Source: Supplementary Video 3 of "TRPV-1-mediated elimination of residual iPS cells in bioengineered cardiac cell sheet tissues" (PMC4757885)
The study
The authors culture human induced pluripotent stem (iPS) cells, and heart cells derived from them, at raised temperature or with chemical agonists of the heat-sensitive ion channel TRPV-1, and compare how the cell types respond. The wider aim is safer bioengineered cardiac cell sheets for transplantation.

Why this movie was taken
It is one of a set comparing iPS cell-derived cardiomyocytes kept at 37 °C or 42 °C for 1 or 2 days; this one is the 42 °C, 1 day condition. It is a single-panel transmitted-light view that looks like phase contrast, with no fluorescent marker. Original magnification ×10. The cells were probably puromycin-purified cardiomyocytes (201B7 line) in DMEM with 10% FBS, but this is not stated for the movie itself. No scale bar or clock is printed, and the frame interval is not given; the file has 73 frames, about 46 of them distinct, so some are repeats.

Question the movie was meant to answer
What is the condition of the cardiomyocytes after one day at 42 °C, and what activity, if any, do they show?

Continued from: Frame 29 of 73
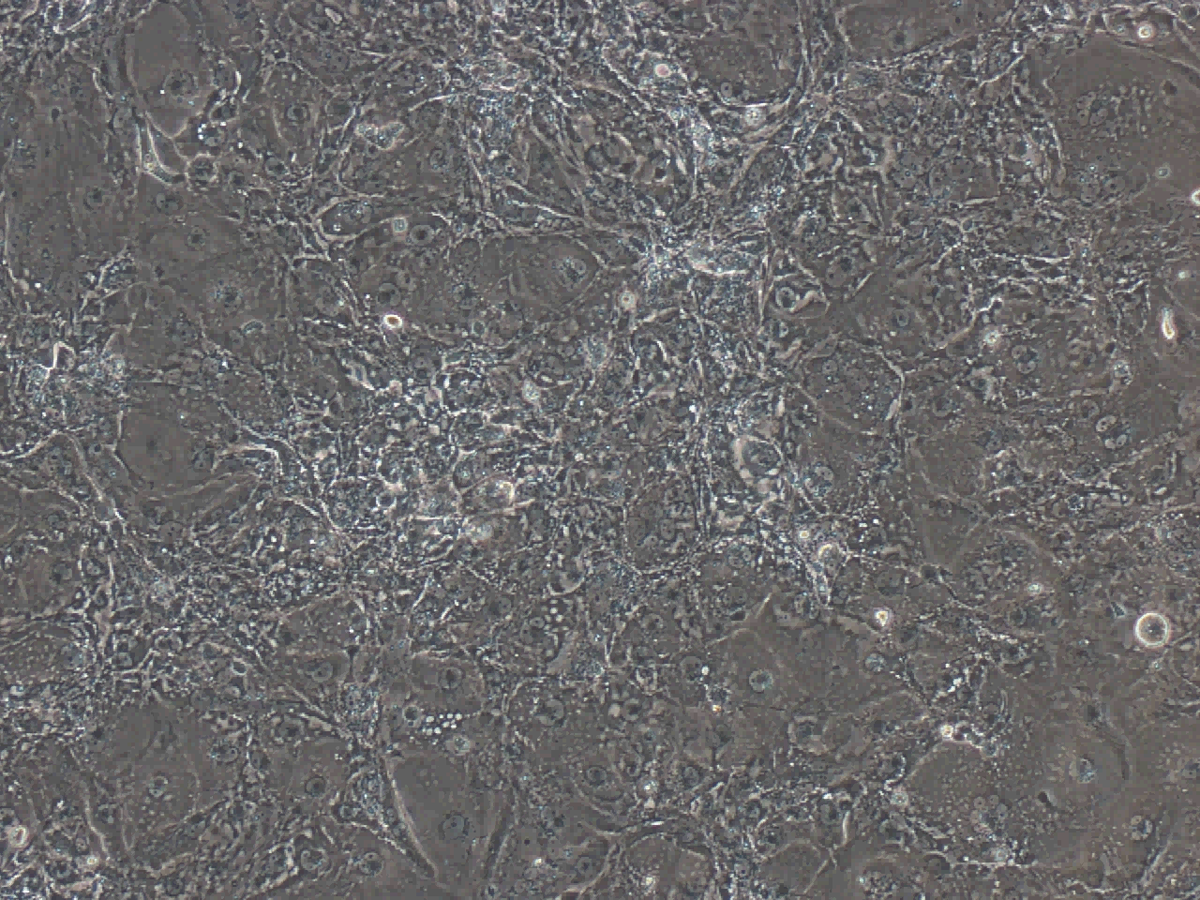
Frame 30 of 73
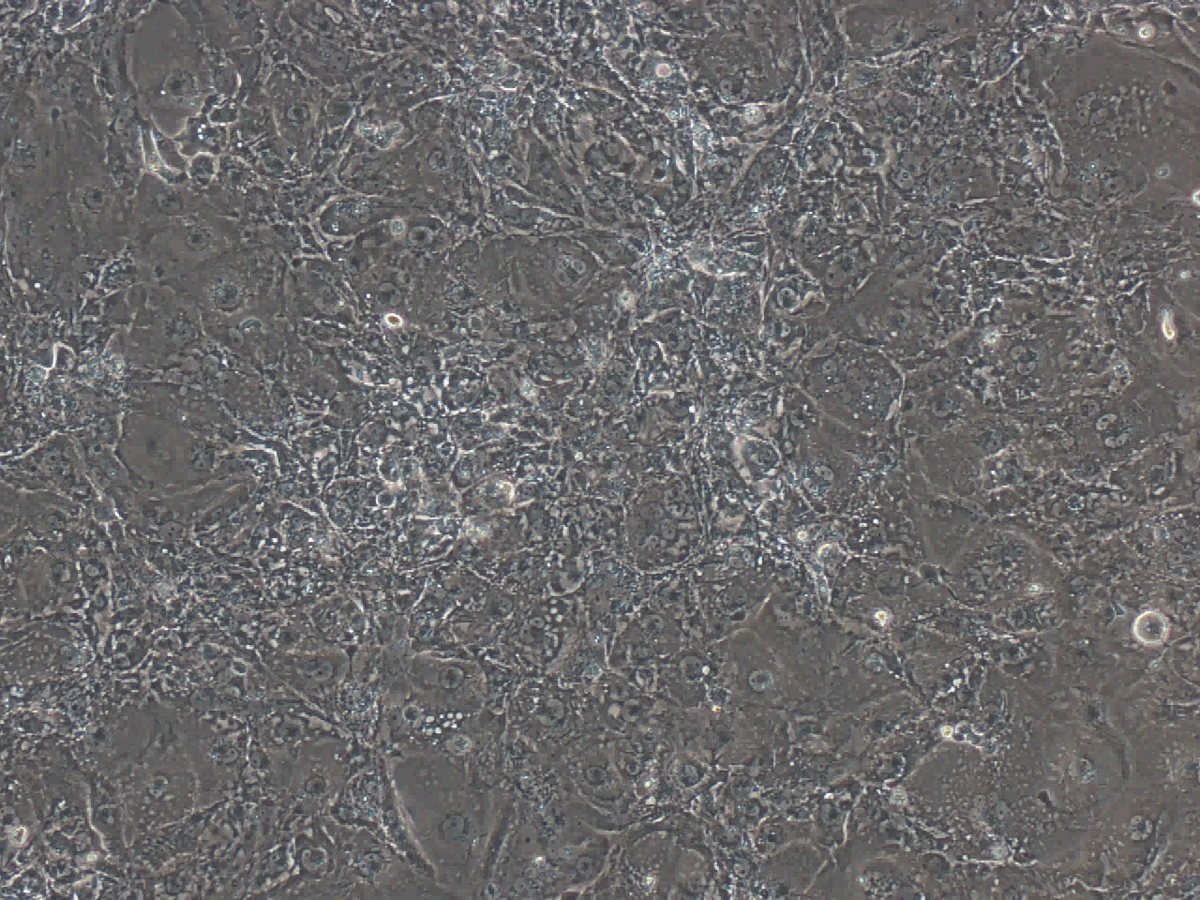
The whole layer contracts for the second time. In one step, displacement rises from the faint onset at frame 29 to its peak, and every region takes part: flat cells and thin-bordered groups draw inward, and the dense tracts between them are stretched. The pointed margin at the upper left is pulled inward again, and the dense tract below the small refractile cell shifts about as far. The small refractile cell, the rounded pair and several nuclei hardly move, because they sit where the opposing pulls nearly balance.

The pattern of movement is almost identical to the first beat, place by place, in direction and size. The same cells are therefore contracting against the same attachments, which fits repeated, all-or-none excitation of a connected layer better than independent twitches or crawling. Gap-junction coupling is the likely cause of the shared timing, though nothing here reports voltage or calcium directly.

This beat peaks about 25 frames after the first. The lower granular body keeps its slow one-way drift and does not share the contraction.

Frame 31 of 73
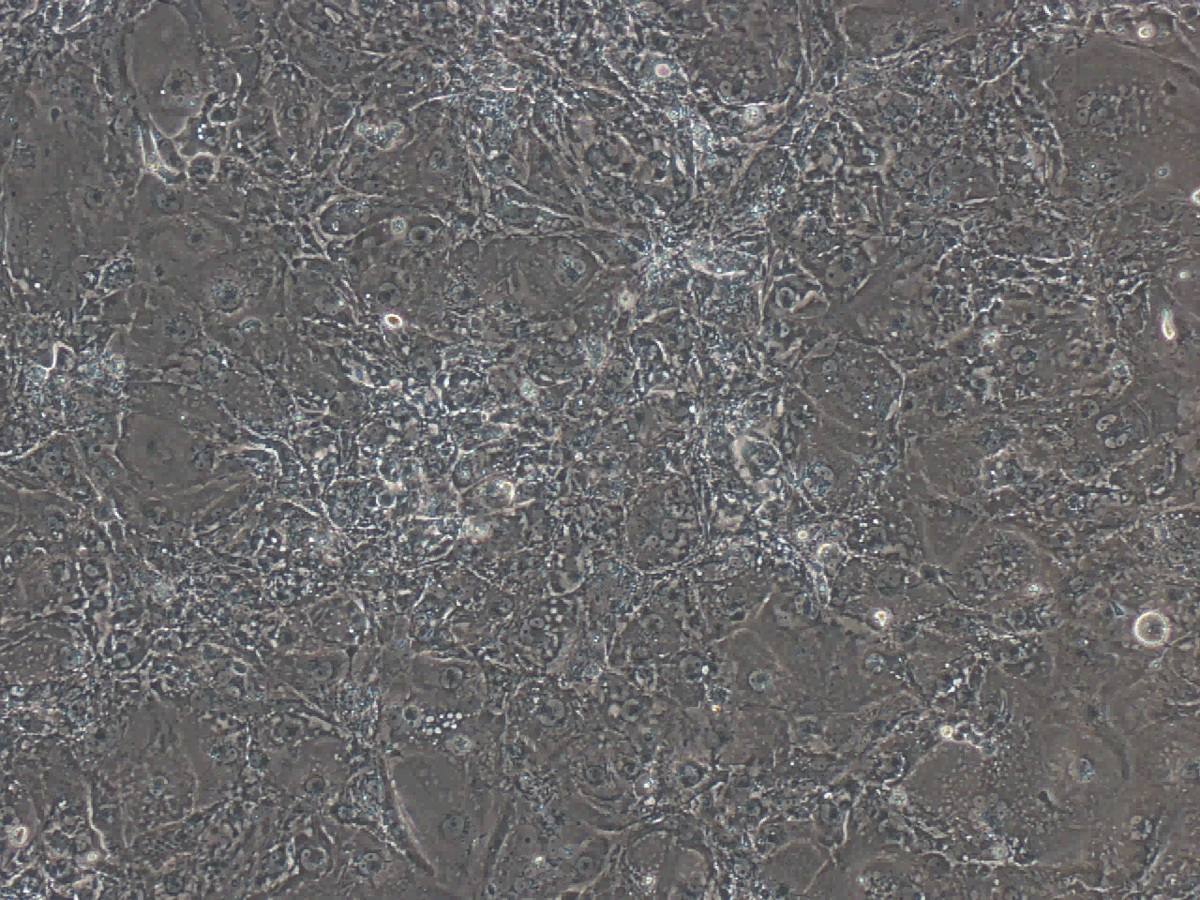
The layer is still contracted but has begun to relax. Around four-fifths of the peak displacement remains, and the pointed margin at the upper left is still drawn inward, though slightly less than at frame 30. Myosin is probably still cycling while calcium starts to be cleared.

The release is not quite even. The upper and right-hand parts of the layer have given back about a third of their displacement, while the lower left is still close to its peak. Local differences in calcium removal, in stiffness, or in when each patch was excited could produce this, and a coupled sheet need not relax everywhere at once. The image is also refreshed at this frame, so I treat small regional differences with caution.

The central pair and the small refractile cell again stay nearly still, as points that carry little net strain. The lower granular body moves only by its slow drift. No border opens under the pull, and the cells remain attached with no new rounding.

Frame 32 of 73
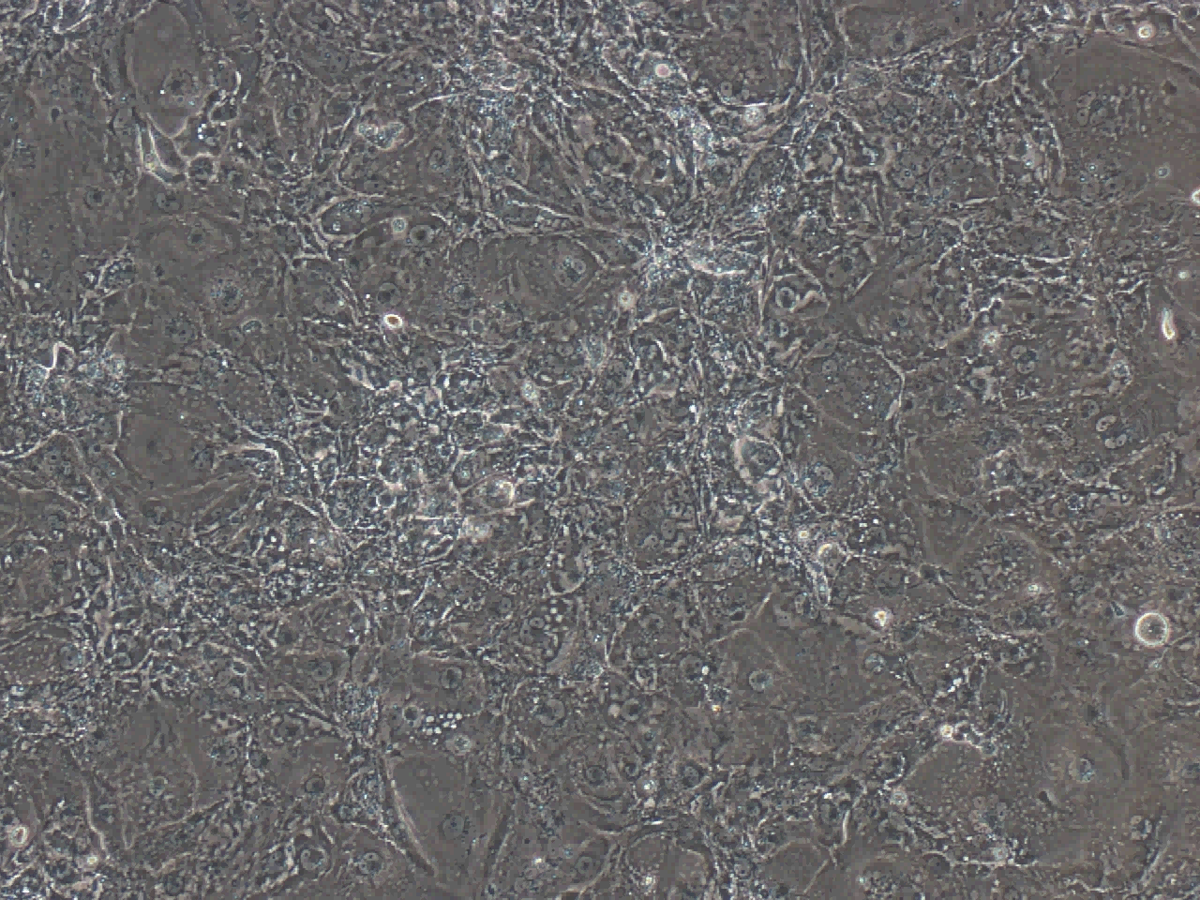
The whole layer relaxes quickly over this step, giving back more than half of the displacement that was left at frame 31. The pointed margin at the upper left reopens, the flat cells spread, and the stretched dense tracts shorten back, all along the path they took in contraction. Only about a third of the peak remains, and the uneven release seen one step earlier has mostly evened out.

The sequence of one-step rise, brief hold and fast return repeats the first beat. It suits a calcium transient of ordinary shape, with SERCA and the sodium–calcium exchanger clearing calcium while titin, adhesions and stretched neighbours restore length. Calcium clearance that failed after the heat should leave the cells shortened or slow to recover, and neither is obvious.

The small refractile cell and the central pair remain nearly fixed as before, so they are poor gauges of the layer's activity. The lower granular body does not rebound with the muscle, which keeps it apart from the contraction. The layer stays attached, with no new rounding.

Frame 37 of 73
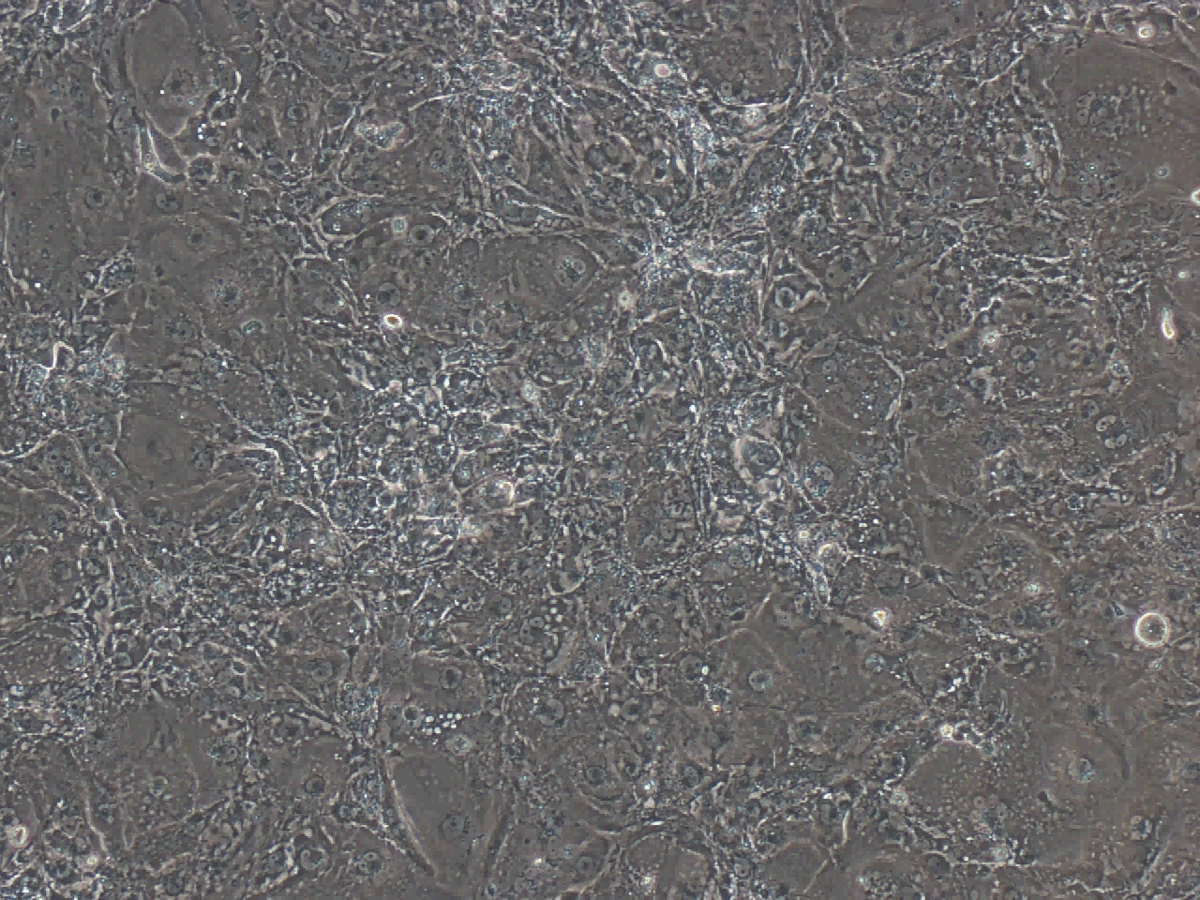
The cardiomyocytes complete most of their second relaxation and go quiet. The remaining third of the displacement falls to about a fifth by frame 37, quickly at first and then slowly, in every region together. The pointed margin at the upper left and the flat cells are almost back at their resting shapes, much as at this stage of the first beat. Low calcium, passive titin recoil and slow creep of an adherent layer would explain the tail; compression lag may lengthen it.

The lower granular body again draws toward the dense side, becoming narrower and more compact, while the upper cell, the border between the pair and the nearby nuclei hold still. It has now moved the same way through two beats and the pause between them, without a clear return, so rocking by a contracting cell underneath is unlikely. A loose body sliding over the layer is the simpler reading.

Two refractile bodies elsewhere keep creeping the same way. The layer itself shows no net movement, and it stays attached.

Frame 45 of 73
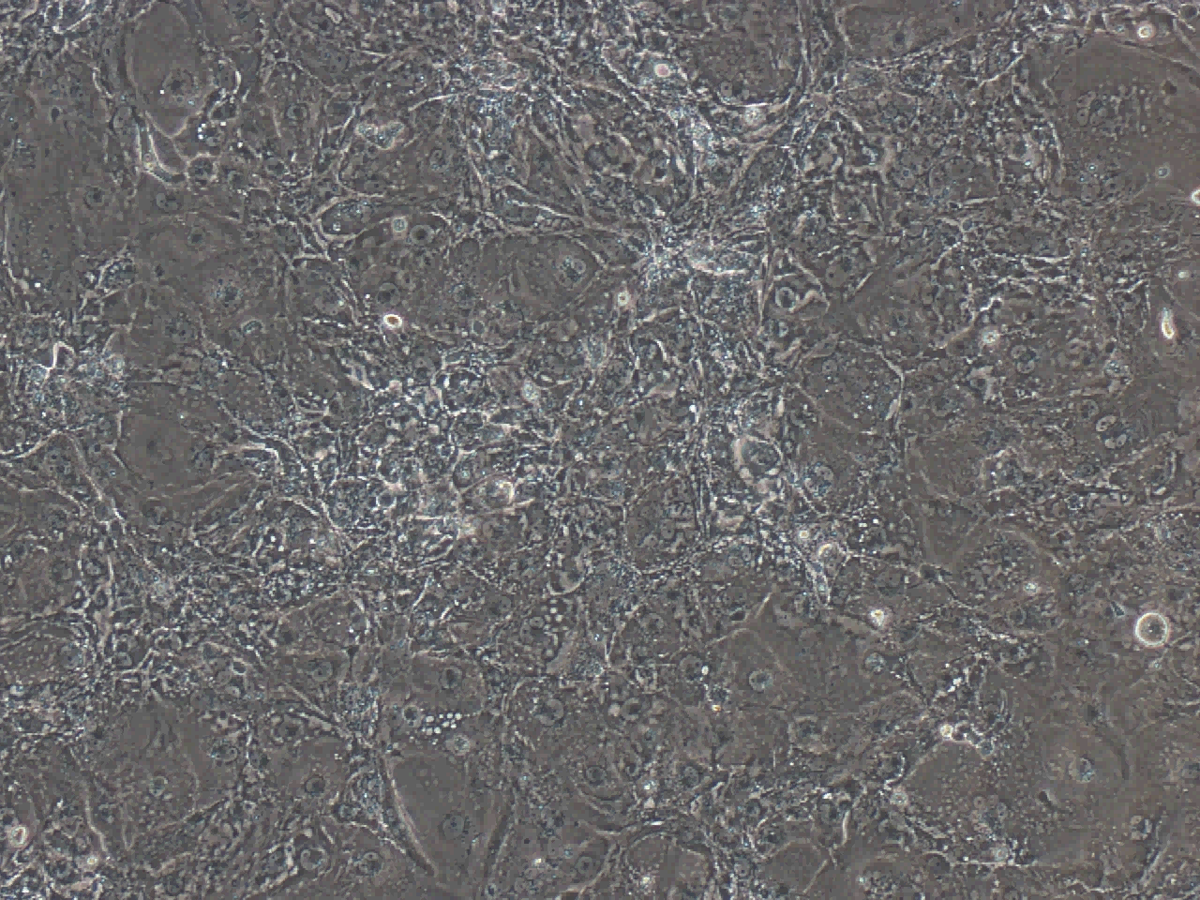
The cardiomyocytes rest after their second beat. The slow tail of relaxation dies away across the whole layer, and nothing contracts. The pointed margin at the upper left eases the last small distance toward its resting position; a slight change there is the end of the return, since it runs opposite to the contraction.

This second pause resembles the first: all regions quiet together, as expected when a coupled layer waits for its pacemaker cells to reach threshold again. Quiet here therefore belongs to the beat cycle, and I would not read it as cells stunned by heat.

In the central tract, the lower granular body slides a little further, and a round outline with darker contents is appearing in the place it has left. That is probably a nucleus in the flat cell beneath, which the body had been covering. The underlying cell is therefore intact and in place while the body moves over it, which supports a loose cell or clump of debris. The upper cell and neighbouring nuclei hold still.

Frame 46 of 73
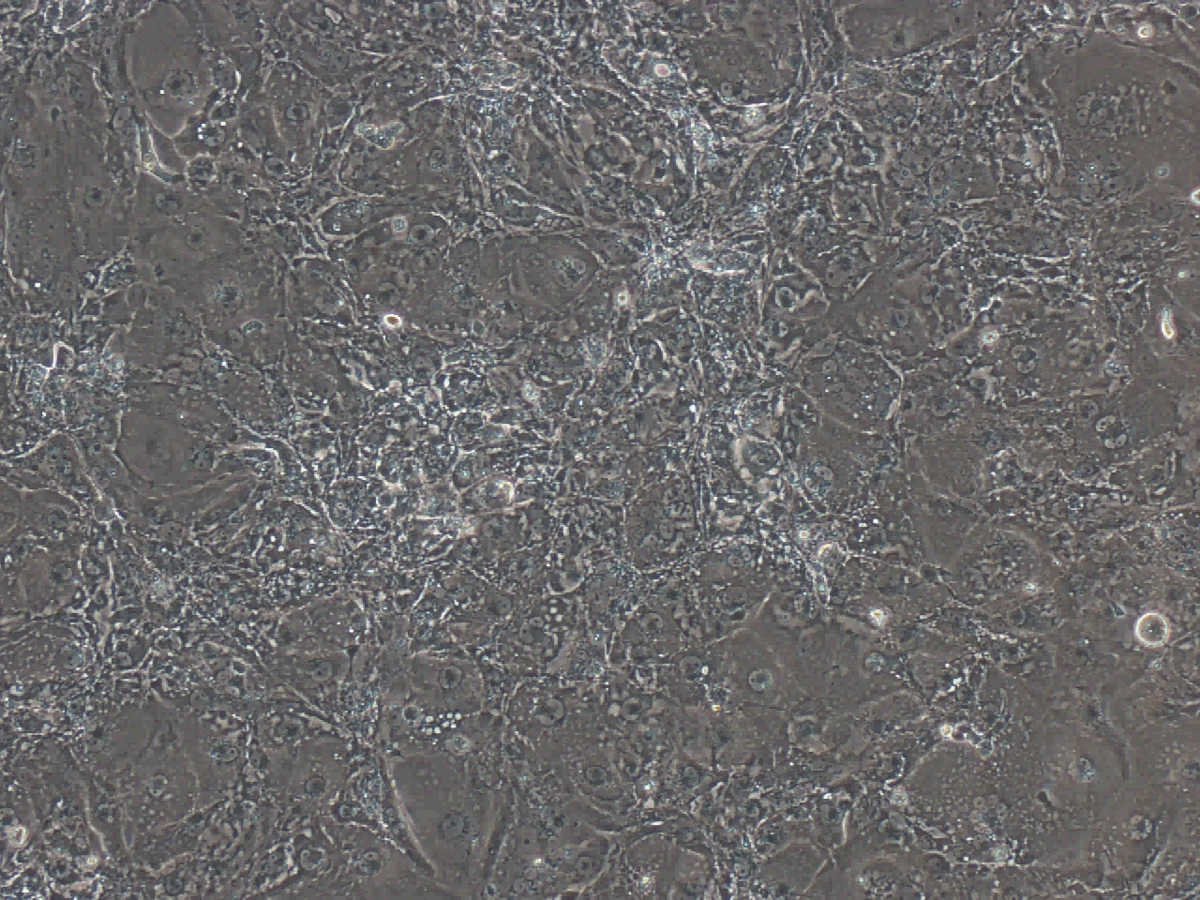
The layer makes no contraction over this step and is now fully relaxed. Borders, flat cells and dense tracts settle the last small distance to rest, in the direction opposite to contraction, as the compressed image is refreshed. The bright edging of the pointed margin at the upper left looks thinner because it is better resolved, and it sits at its resting position. The oval, granular cell farther down likewise looks more angular in the refreshed image without being drawn inward.

The recovery after the second beat is thus as complete as after the first. A layer that returns to the same place twice is acting elastically, with no sign of contracture from uncleared calcium and no slipping of adhesions.

The sharper image also shows the round nucleus-like outline more clearly beside the lower granular body, in the region the body used to cover. The upper cell of the pair, the small refractile cell and nearby nuclei keep their places. The layer remains attached, with no new rounding.

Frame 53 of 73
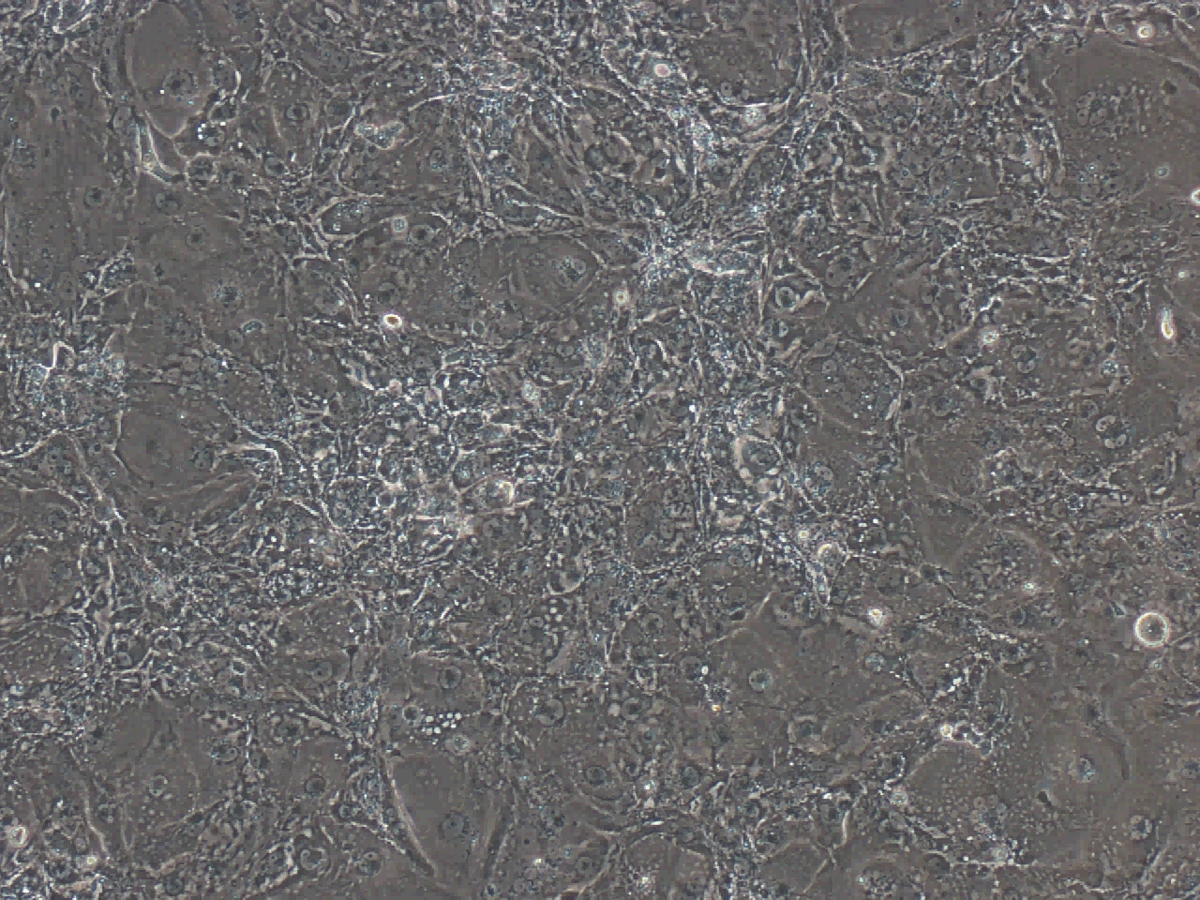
The cardiomyocytes stay at rest for almost the whole interval, and then the third contraction begins. Frames 46 to 52 show no measurable movement of the layer. At frame 53, borders in every region make a very small shift, about a fourteenth of full contraction, in the directions the earlier beats took. The pointed margin at the upper left is starting to be drawn inward, not recoiling.

The same faint onset preceded the second beat, so frame 53 has probably caught the moment when excitation has spread and calcium release is just beginning to load the myofibrils. Its appearance everywhere at once again suits rapid conduction through gap junctions, since separate pacemakers would be unlikely to fire within the same step each time.

This onset comes about 24 frames after the second one, close to the previous spacing, so the rhythm looks fairly regular even though no rate can be given without the frame interval. The lower granular body drifts only slightly, and the layer stays attached.

